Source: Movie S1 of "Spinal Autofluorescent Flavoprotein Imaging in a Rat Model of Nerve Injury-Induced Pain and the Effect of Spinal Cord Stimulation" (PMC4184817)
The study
The authors image metabolic activity in the superficial dorsal horn of anaesthetised rats with nerve injury-induced pain (Seltzer model: partial ligation of the left sciatic nerve, 14 days earlier), and test what spinal cord stimulation does to it.

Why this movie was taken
It is the example recording for noxious stimulation in a neuropathic Sprague Dawley rat. The dorsal surface of the exposed cord at vertebral level T13 is filmed before, during and after electrical stimulation of the left sciatic nerve (10 s, 2.5 mA, 10 Hz). There is no added dye: the signal is native flavoprotein autofluorescence (blue excitation, green emission), brighter when flavoproteins are oxidised. Frames are subtracted ΔF/F images in grey: lighter is above the pre-stimulus mean, darker is below. In the matching figure, grey runs from −0.75% to +0.75%, the upper half is left (stimulated side), the lower half is right, and a dural vein lies in the centre; the movie probably has the same layout. Frame interval, stimulus-onset frame and scale are not given for the movie.

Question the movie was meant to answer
Does spinal autofluorescence change with sciatic nerve stimulation and, if so, where, when and in which direction?

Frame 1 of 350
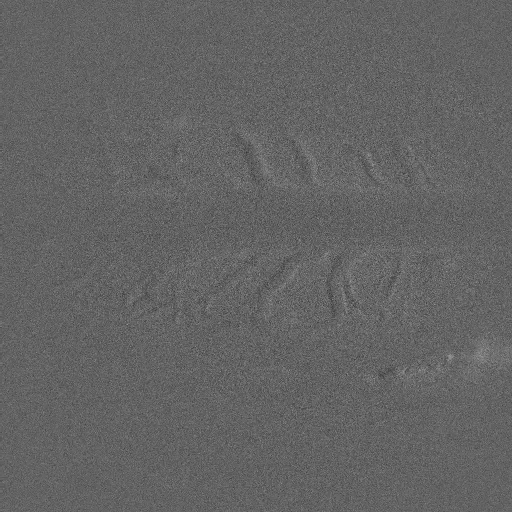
The lumbar dorsal horn is at rest, its mitochondrial redox state close to its own pre-stimulus mean: ΔF/F is almost uniform, with both sides only faintly lighter than the midline and no patch standing out. Sciatic afferents enter this part of the cord through the dorsal roots and excite neurons in the superficial laminae, mainly on their own side, by releasing glutamate. Restoring ion gradients after firing costs ATP, so mitochondria speed up electron transport and their flavoproteins, FAD-bound enzymes that fluoresce when oxidised, should brighten. In mice, hindpaw vibration brightens the same-sided dorsal horn at T13 and L1 within 0.2 s, peaking at 0.6–0.8 s (PMC4499883); in cortex, a slower darkening often follows as flavins are re-reduced and blood volume rises.

The 10 s sciatic train will test whether input from the injured nerve produces such a signal. Two weeks after partial ligation, the left horn is probably sensitised, though one animal without a control cannot show that.

The slanted lines flanking the midline on both sides are probably surface vessels or dorsal rootlets. Their paired light and dark edges suggest that breathing or the pulse has shifted the cord slightly, rather than a metabolic change. The bright streak at the far edge of the presumed right side is probably also non-neural, perhaps moving fluid or tissue margin.

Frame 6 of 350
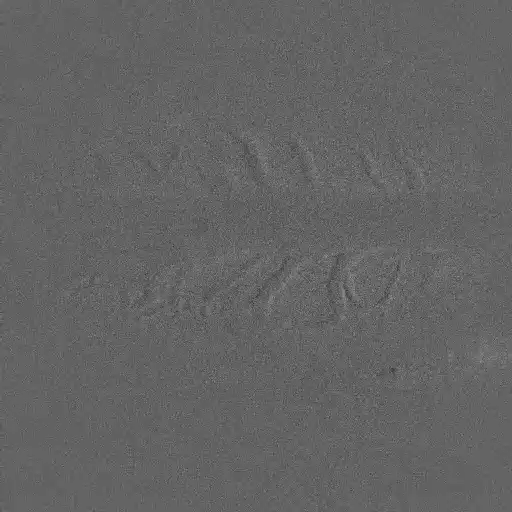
The dorsal horn is still at metabolic rest: neither side develops a patch above the noise, so there is no sign yet that sciatic input has raised mitochondrial oxidation.

What does change is the cord's position. The paired edges along the vessels or rootlets almost vanish on both sides, then return in the same places with the same light-dark order. Flavoprotein redox would not switch on and off along narrow lines on both sides at once, so this strengthens the motion reading. The cord probably rocks with breathing or the pulse, sampled at different phases. Because the edges appear on structures crossing the cord, much of the shift probably runs along its length.

The bright streak at the outer edge of the presumed right side persists while the vessel edges disappear, then fades. It therefore follows a separate, slower process, perhaps draining or drying surface fluid, and is unlikely to be neural. A true response should instead be a broad, sustained change over the left horn.

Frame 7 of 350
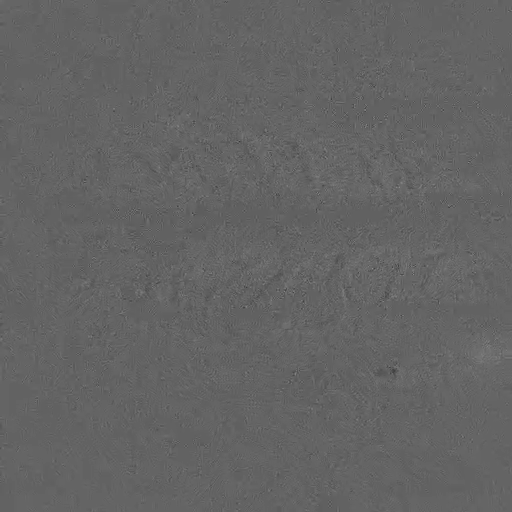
The dorsal horn stays at metabolic rest: neither the left side nor the right develops a broad change above the noise, so sciatic input has not yet visibly shifted mitochondrial redox state. The paired edges along the vessels or rootlets weaken on both sides together, as expected if the cord has moved back toward its average position within its breathing or pulse cycle, although heavier image smoothing in this frame may account for part of the loss.

On the presumed right side, well lateral to the vessels, a tiny dark spot holds its place and strength while the edges fade, so it does not follow the cord's movement. It is too small for a dorsal horn response, and lies on the side opposite the nerve to be stimulated; a local shift of surface fluid or tissue is more likely. The pale patch at that side's outer edge also remains, so its earlier fading was not complete.

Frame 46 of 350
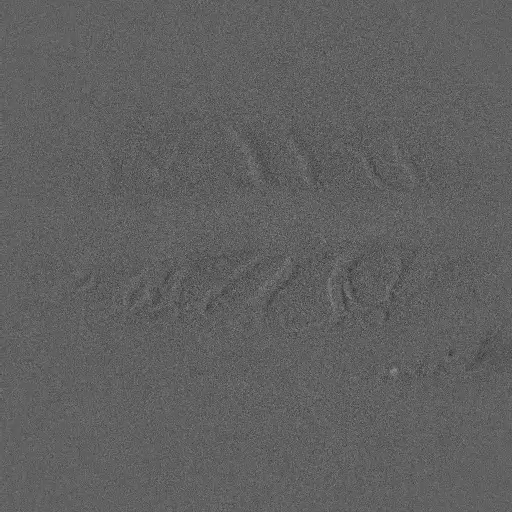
The dorsal horn still shows no activity-related oxidation: no broad brightening rises over the left side. Both sides instead sink together, from faintly lighter to faintly darker than the midline, at a similar pace. A matched, steady change on both sides fits baseline drift, flavin bleaching or blood volume better than one-sided sciatic input.

The cord rocks regularly throughout the interval. The vessel or rootlet edges sharpen on both sides about every 5.5 frames and almost vanish in between, so this frame catches one peak in a long series. The light-dark order of the edges is now the reverse of that in the first frames, which means the cord moves to both sides of its average position. So steady a rhythm fits breathing, or the pulse sampled at intervals, and not a hindlimb twitch.

On the presumed right, the outer-edge patch passes from light through neutral to dark, while the small lateral spot goes from dark to light. Slow surface fluid or tissue movement would cross its own pre-stimulus mean this way, so much of this interval probably belongs to the baseline.

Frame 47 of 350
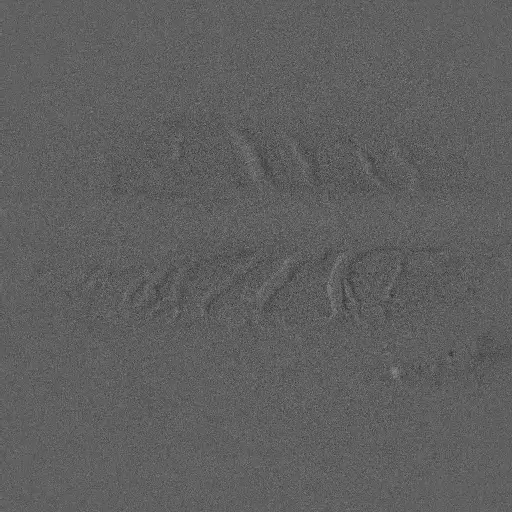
The dorsal horn is still at metabolic rest: neither side gains a broad light or dark patch between these consecutive frames, so no flavoprotein response to sciatic input is visible yet.

The cord stays at the displaced peak of its cycle. The edges of the crossing vessels or rootlets persist on both sides, and a thin dark line deepens lengthwise along the right border of the midline band, probably the margin of the dural vein or a small vessel beside it. A similar line came with some earlier peaks, and the left border also turns faintly dark. Sideways sliding should darken one border and lighten the other, so matching borders favour a slight filling of the vein with each cycle, since blood absorbs both excitation and emitted light; a small change in the cord's height could do the same. Mitochondrial redox change should not be confined to so narrow a line.

Breathing, or an undersampled pulse, remains the likeliest driver.

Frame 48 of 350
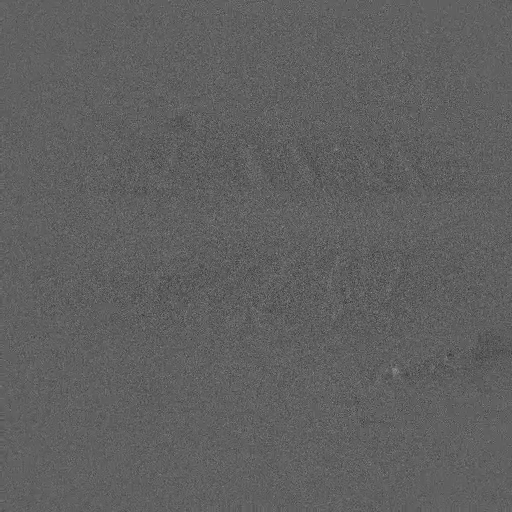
The dorsal horn still shows no activity-related oxidation. The faint darkening flanking the midline persists on both sides, with no broad brightening on the left, so baseline drift, bleaching or a small rise in blood volume remains likelier than one-sided sciatic input.

The cord has slid most of the way back toward its average position in a single frame: the vessel or rootlet edges fade together on both sides, leaving weak traces in the same places. The thin lengthwise line beside the midline largely disappears with them. Such a quick reversal suits a venous pulse or breath as well as the movement itself, so it does not separate the two. So rapid a return, after many similar cycles, fits breathing or the pulse.

On the presumed right, the small light spot and dark outer-edge patch stay put while the cord moves back, again separating them from this fast motion and suggesting slower changes in surface fluid or tissue.

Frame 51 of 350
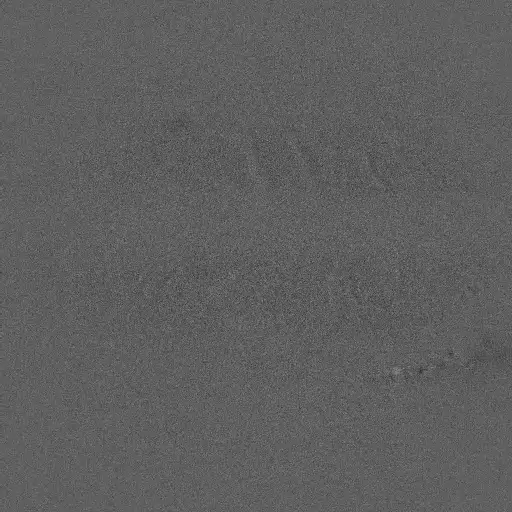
The left dorsal horn does not brighten relative to the right as stimulation probably begins. Averaged over the first 50 frames the field is flat, vessel edges and outer patch included, so those frames look like the pre-stimulus reference, and the sciatic train has probably started at about this frame. A single frame is too little for a flavoprotein response to build up.

The faint darkening flanking the midline persists on both sides even when the vessel or rootlet edges have vanished, so displacement alone does not explain it. It was already deepening at the same pace through the reference period. A rise in tissue blood volume or slow flavin bleaching would darken both sides, and neither needs sciatic input.

The cord completes its return to its average position, stays there briefly, then shifts again with the same light-dark order, continuing its steady cycle. The edges return more clearly on the left, perhaps because the cord rolls slightly as it moves.

A small dark patch at the lateral border of the left band is present at both ends of the interval. It began darkening well before this, so it is not a response; a surface vessel is one possible source.

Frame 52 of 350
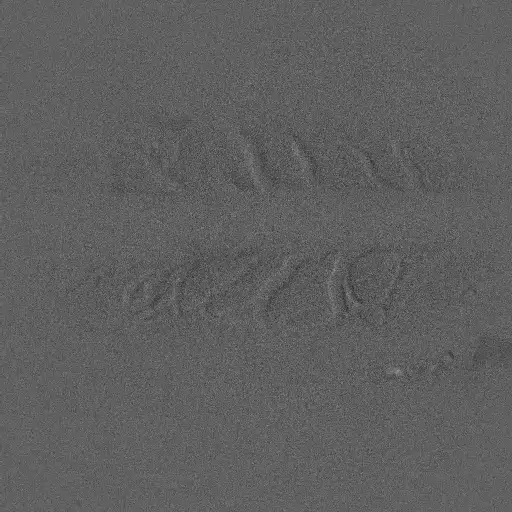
The dorsal horn still shows no activity-related oxidation: the faint darkening beside the midline stays similar on both sides, with no broad brightening on the left.

The cord swings back to a displaced position within one frame. Strong edges return along the crossing vessels or rootlets on both sides, in the same light-dark order, five frames after the previous peak. The same cycle of about 5.5 frames ran through the whole reference period, so it predates the stimulus. This favours breathing, or the pulse sampled at intervals, over an evoked twitch; without a frame interval they cannot be separated.

The thin dark line along the right border of the midline band returns too, with a fainter one on the left, as at earlier peaks. The tissue on both sides also tends to dim slightly at this phase of the cycle, more than the vein does. Sideways sliding should darken one border and lighten the other, so a small surge of blood in the vein and tissue with each breath or beat is a better explanation, although a change in the cord's height could contribute.

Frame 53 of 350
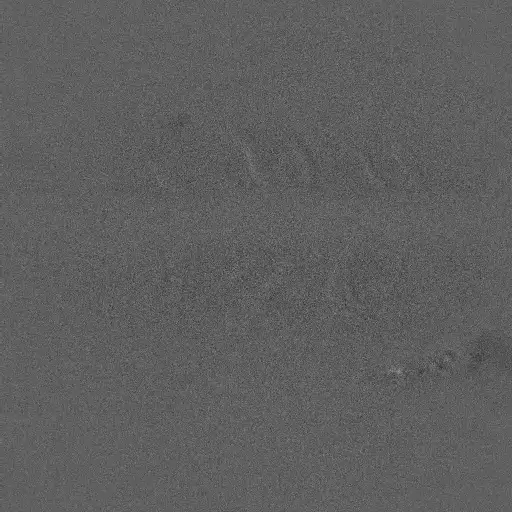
The dorsal horn still shows no activity-related oxidation: the faint darkening flanking the midline stays similar on both sides, and the left does not brighten.

The cord has moved most of the way back toward its average position in one frame, as it did after the previous strong displacement. The crossing vessel or rootlet edges nearly vanish on the right but linger on the left, again suggesting slight roll. The lengthwise line on the right midline border fades as well, and the left one weakens, so any venous filling is as brief as the movement, as a breath or pulse would make it.

On the presumed right, the lateral spot and outer-edge patch now belong to a row of small light and dark points. Their contrast has been building gradually over the last several frames, regardless of the cord's position, so surface fluid or a tissue margin creeping slowly is the likeliest cause; dorsal horn metabolism would not produce so fine an alternation.

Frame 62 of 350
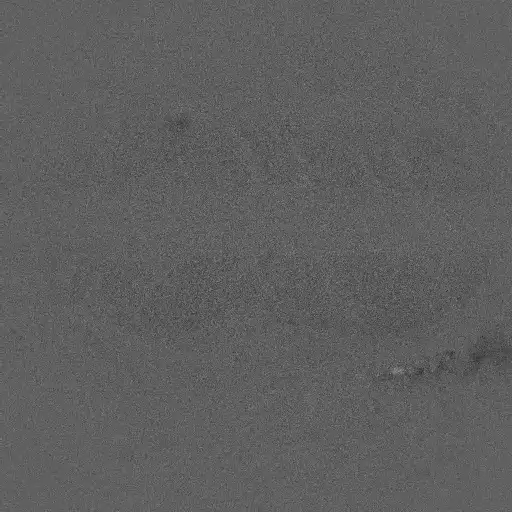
The dorsal horn still shows no clear activity-related oxidation: through nearly two movement cycles, neither side brightens. The faint darkening beside the midline persists on both sides and is now slightly clearer on the right, opposite the stimulated nerve. A small relative gain on the left is what sciatic drive would give, but the difference is no larger than the drift between the sides during the reference period, so it cannot be counted as a response.

The cord is displaced once, midway, five to six frames after the last peak, then settles. Weak edges are now visible mainly on the left, as they were just before the earlier peak. So regular a rhythm, unchanged since the start, makes breathing or an undersampled pulse much likelier than a twitch.

The small dark patch at the left band's lateral border darkens further, slowly and without following the movement; a filling surface vessel or a shifting fold could explain so small a spot. On the presumed right, the row of points sharpens gradually through the whole cycle, consistent with slow fluid or tissue change.

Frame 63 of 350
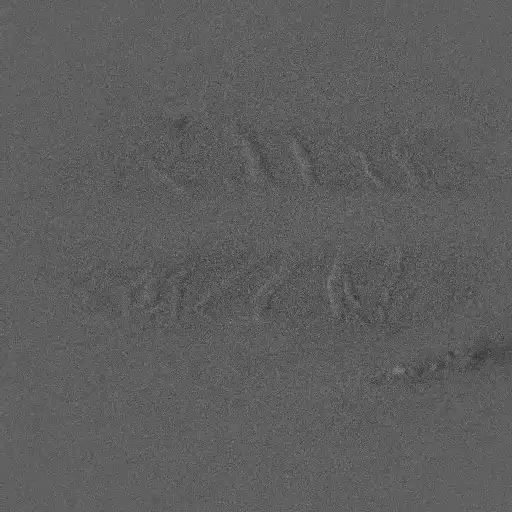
The dorsal horn still shows no activity-related oxidation. The faint darkening flanking the midline persists on both sides through the change in cord position, and the left does not brighten, so sciatic input has not visibly shifted mitochondrial redox state.

The cord swings back to a displaced position within one frame: light-dark edges return along the crossing vessels or rootlets on both sides, five to six frames after the last displacement. The weak left-sided edges of the previous frame therefore did lead into another peak, supporting a steady breathing cycle or undersampled pulse.

This time no distinct dark line borders the midline on the right, although both borders still dim a little as the cord swings. The right border has been growing lighter over the last several frames, which may mask its dark phase, so venous filling with each cycle remains possible.

The small dark patch at the left band's lateral border keeps its slow darkening, at a pace it had before stimulation, so it is unlikely to be a building response. On the presumed right, the row of points also remains, consistent with slow fluid or tissue change.

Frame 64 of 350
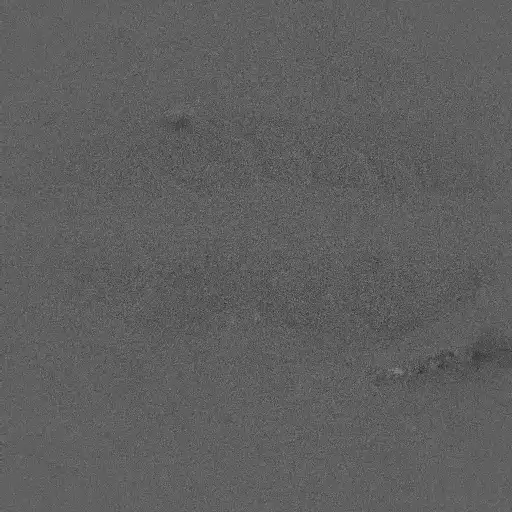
The dorsal horn still shows no activity-related oxidation. The cord has moved back to near its average position within one frame, wiping out the crossing vessel or rootlet edges on both sides. This is as abrupt as the returns after earlier peaks, and it fits breathing or the pulse. With those edges gone, the faint darkening flanking the midline remains on both sides and the left does not brighten, so blood volume or bleaching still explains it better than sciatic drive.

The small dark patch at the left band's lateral border stays put and now shows a pale rim on its outer side. A light-dark pair suggests a slightly displaced vessel or membrane fold, making my suggestion of simple vessel filling less likely.

On the presumed right, the row of points is a little sharper, continuing a rise in contrast that began before this cycle and did not pause at the displaced frames. Slow movement of fluid or a tissue margin remains the best reading.

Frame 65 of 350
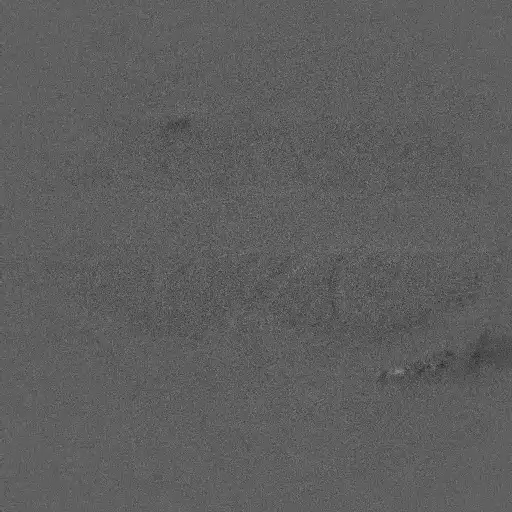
The dorsal horn still shows no activity-related oxidation. The faint darkening persists on both sides and is, if anything, slightly clearer on the presumed right, while the left gains no broad light or dark patch. Slow blood volume change or flavin bleaching remains likelier than sciatic drive.

The cord is near its average position, two frames after its last peak, with only a weak dark trace of one crossing vessel or rootlet on the right. A faint light line is now appearing along the right midline border. Earlier peaks made this border dark, and with the cord settled it has been lightening slowly for several frames, so a gradual change in the vein's width or the cord's position may be starting beneath the fast cycle.

The small dark patch at the left band's lateral border keeps darkening, and its pale outer rim is still faintly there, consistent with a vessel or fold being slowly displaced. The row of points on the right continues to sharpen.

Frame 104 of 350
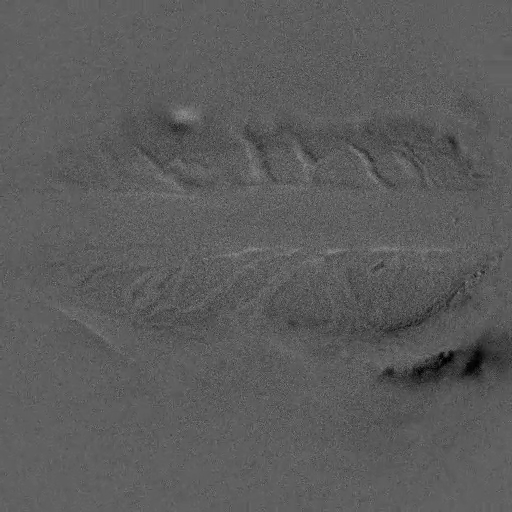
The dorsal horn still shows no broad oxidation confined to the left, but the cord has gradually changed its resting outline. Light-dark edges strengthen along its vessels or rootlets, and unlike the earlier brief peaks they are accompanied by steadily sharper borders: a light line where the right side meets the midline and a dark curve at its lateral margin. The left side also darkens laterally and has a partial light line medially. This rough mirror symmetry suggests that the vein has narrowed or both sides have drawn inward or changed height, beyond simple sliding. Stimulus-driven muscle tension or blood pressure could do this; so could slow settling.

The tissue beside the midline behaves differently from the lateral margins. It stops darkening on both sides partway through the interval and begins to lighten, about equally left and right. Bleaching should not reverse, so less blood in the tissue, a change in height, or weak flavoprotein oxidation on both sides becomes possible.

The fast cycle continues but lengthens slightly, to nearly six frames, as a free-running breath or undersampled pulse could. The left lateral patch gains a strong, lasting light partner on its outer side, supporting a displaced vessel or fold. On the right, the outer row and patch darken steadily, probably fluid or tissue movement.

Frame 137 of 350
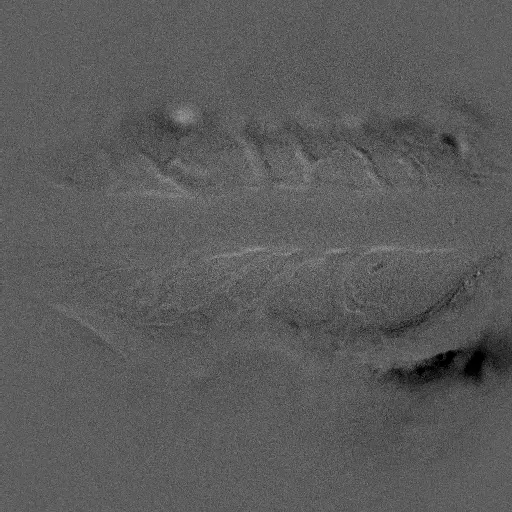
The medial cord tissue lightens on both sides at once. A broad pale band builds along each side of the midline, from below the surrounding field to clearly above it, nearly equal on left and right, while the lateral margins stay dark. This reverses the earlier darkening, so bleaching cannot explain the tissue signal alone. Flavoprotein oxidation would give this direction, but sciatic input should favour the left, and the rise spreads over many movement cycles, whereas spinal flavoprotein signals in mice peak in under a second (PMC4499883). Less blood in the tissue, a slow rise of the cord toward the lens, or a two-sided oxidation all remain possible.

The slow change in the cord's shape continues. The left midline border carries a longer light line, where part of it was dark, and the right one's light line thickens. Simple sideways sliding should lighten one border and darken the other, so matching borders fit a narrower vein or tissue drawn inward. The fast cycle now lasts about six frames, a little longer than at baseline.

On the right, curved lines emerge within the tissue, and the outer patch broadens and darkens, consistent with continuing movement of tissue and surface fluid.

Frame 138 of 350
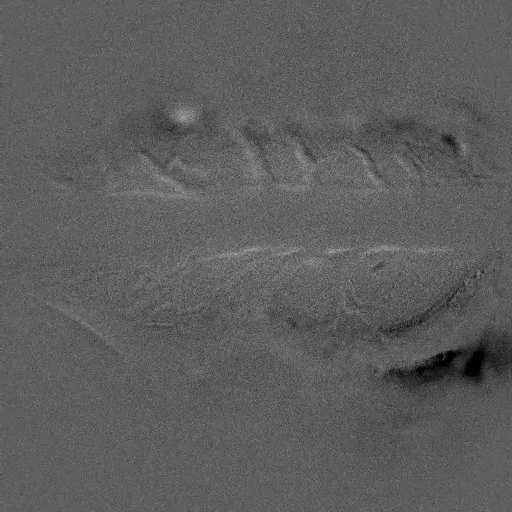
The whole exposed cord brightens in a single frame. Both sides jump by the same amount, about 5 of the 255 grey levels, the midline vein by about 3 and the outer field by nearly 2. This adds to the paired medial pallor already present. It is the largest one-frame change so far, and it is not a left dorsal horn response: it is equal on the two sides, includes the vein, and reaches beyond the cord. Flavoprotein oxidation needs several tenths of a second to build in mouse cord (PMC4499883) and should follow sciatic input to one side. A sudden change in illumination or in the cord's height, or a rapid fall in blood volume, fits better; the movie cannot tell which.

The cord's altered outline hardly moves meanwhile. The light midline borders, dark lateral margins and left lateral light-dark pair hold steady, so the jump is not caused by a shift of these structures across the field. Small changes in the crossing edges on the left and the curved lines on the right fit the continuing breathing or pulse cycle, though uneven image smoothing may contribute.

The dark outer patch on the right barely changes its form.

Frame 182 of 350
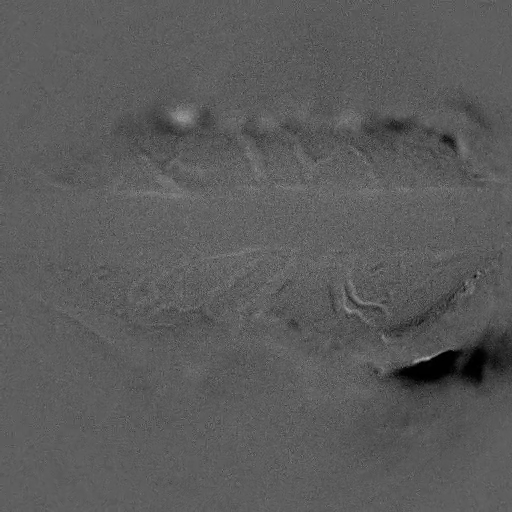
The two-sided medial brightening fades, partly revives, then fades again. The pale bands beside the midline weaken after the jump, rise once more near frame 172, again on both sides and over the vein, and are declining as the interval ends. They remain lighter than the surrounding field on left and right alike. The matching course on both sides still points to illumination, blood volume or cord height, or to oxidation not confined to the stimulated side.

The cord then slides slowly along its length. Over the last ten frames the crossing edges weaken on the left, the light line on the right midline border largely fades, and a dark mark appears beside the paired curved lines on the right. The left border line becomes thinner but longer. Because the right line fades during this slide, its loss may reflect position and not a relaxing vein. The fast breathing or pulse cycle continues on top, about six frames long, and accounts for the repeated strengthening and weakening of the curved lines.

The outer dark patch on the right deepens and gains a sharp bright rim, suggesting a moving fluid or tissue edge. The left lateral margin also darkens in discrete patches, which blood in surface vessels or movement explains better than flavin reduction.

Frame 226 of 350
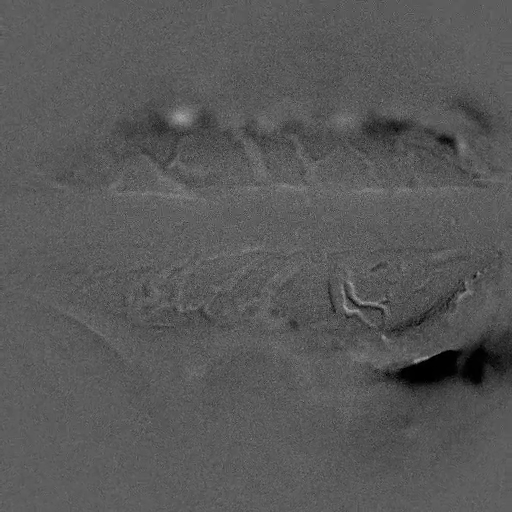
The two-sided medial pallor is draining away. Both sides are now darker than the midline, more clearly than at the start of the interval, and the tissue beside it has lost most of its advantage over the surrounding field. The fall is similar on left and right, so returning blood volume, cord settling or bleaching fits better than sciatic drive. Re-reduction of flavins could also follow the earlier brightening, but neither change was confined to the stimulated side.

The cord's slow slide reaches its furthest point near frames 185–195 and then partly reverses. The breathing or pulse cycle, about 5.8 frames long, continues throughout, so crossing edges sharpen and soften several times on both sides, most strongly while the slide is greatest. The light line on the right midline border strengthens briefly and fades again, so the "relaxation" I described was probably partly position.

On the right, the paired curved lines stay strong as the other edges fade, and a short dark mark beside them persists, suggesting lasting displacement of a vessel loop or membrane fold. The left's lateral dark patches spread slightly but remain marginal.

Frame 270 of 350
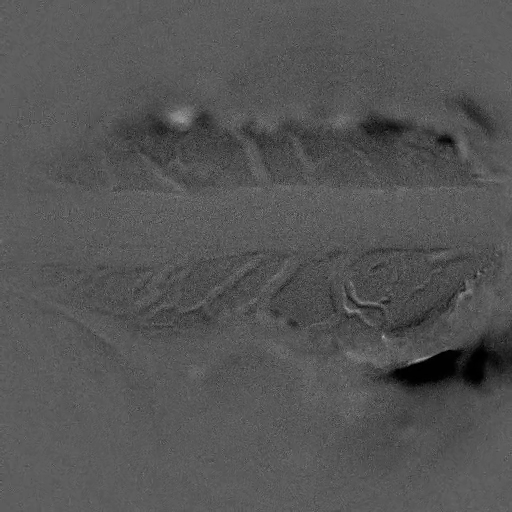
The superficial cord tissue darkens strongly on both sides while the midline vein dims much less, about as much as the field around the cord, so the boundary between them becomes clearer. The crossing vessels or rootlets now stand out partly as whole pale strips against darker tissue, so displacement, which makes paired edges, does not explain all of their contrast. Darkening that largely spares them and the vein suggests a change within the tissue: more blood in small vessels, flavin bleaching or flavin re-reduction. The tissue beside the midline had been lighter than the surrounding field and now falls below it, so more than steady bleaching is probably at work. Re-reduction after sciatic activity would be expected to favour the left, but the medial tissue darkens about equally on both sides.

The light line on the left midline border weakens and the right border turns darker, so the earlier narrowing of the vein or inward pull may be easing. The right crossing strips strengthen, dip and return repeatedly, about every 5.7 frames, consistent with breathing or the pulse. The paired curved lines and dark outer patch on the right persist.

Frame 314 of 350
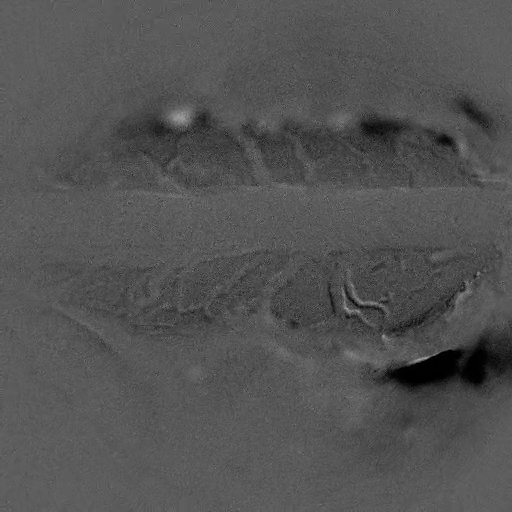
The superficial cord tissue darkens a little further on both sides, reaching its lowest level around frame 300, then levels off. No broad pale patch forms on the left, and the sides follow the same course, so a one-sided sciatic-evoked oxidation remains undetected. The plateau does not separate slow bleaching from a sustained rise in blood volume; flavin re-reduction would have to last long after a 10 s train and act on both sides.

On the left, the pale crossing strips persist through changes in cord position, supporting a real difference in optical change between them and the surrounding tissue. One strip intermittently shows a Y-shaped junction, so it is probably a surface vessel rather than a rootlet.

On the right, the crossing strips are often clearest when the dark line beside the paired curved lines is weak, and fade when that line strengthens. The exchange repeats with the cycle of about 5.5 frames, so the cord probably alternates between positions with breathing or the pulse. My earlier note treated the curved lines as lasting displacement, but that neighbouring line also follows this fast motion. The dark outer patch barely changes.

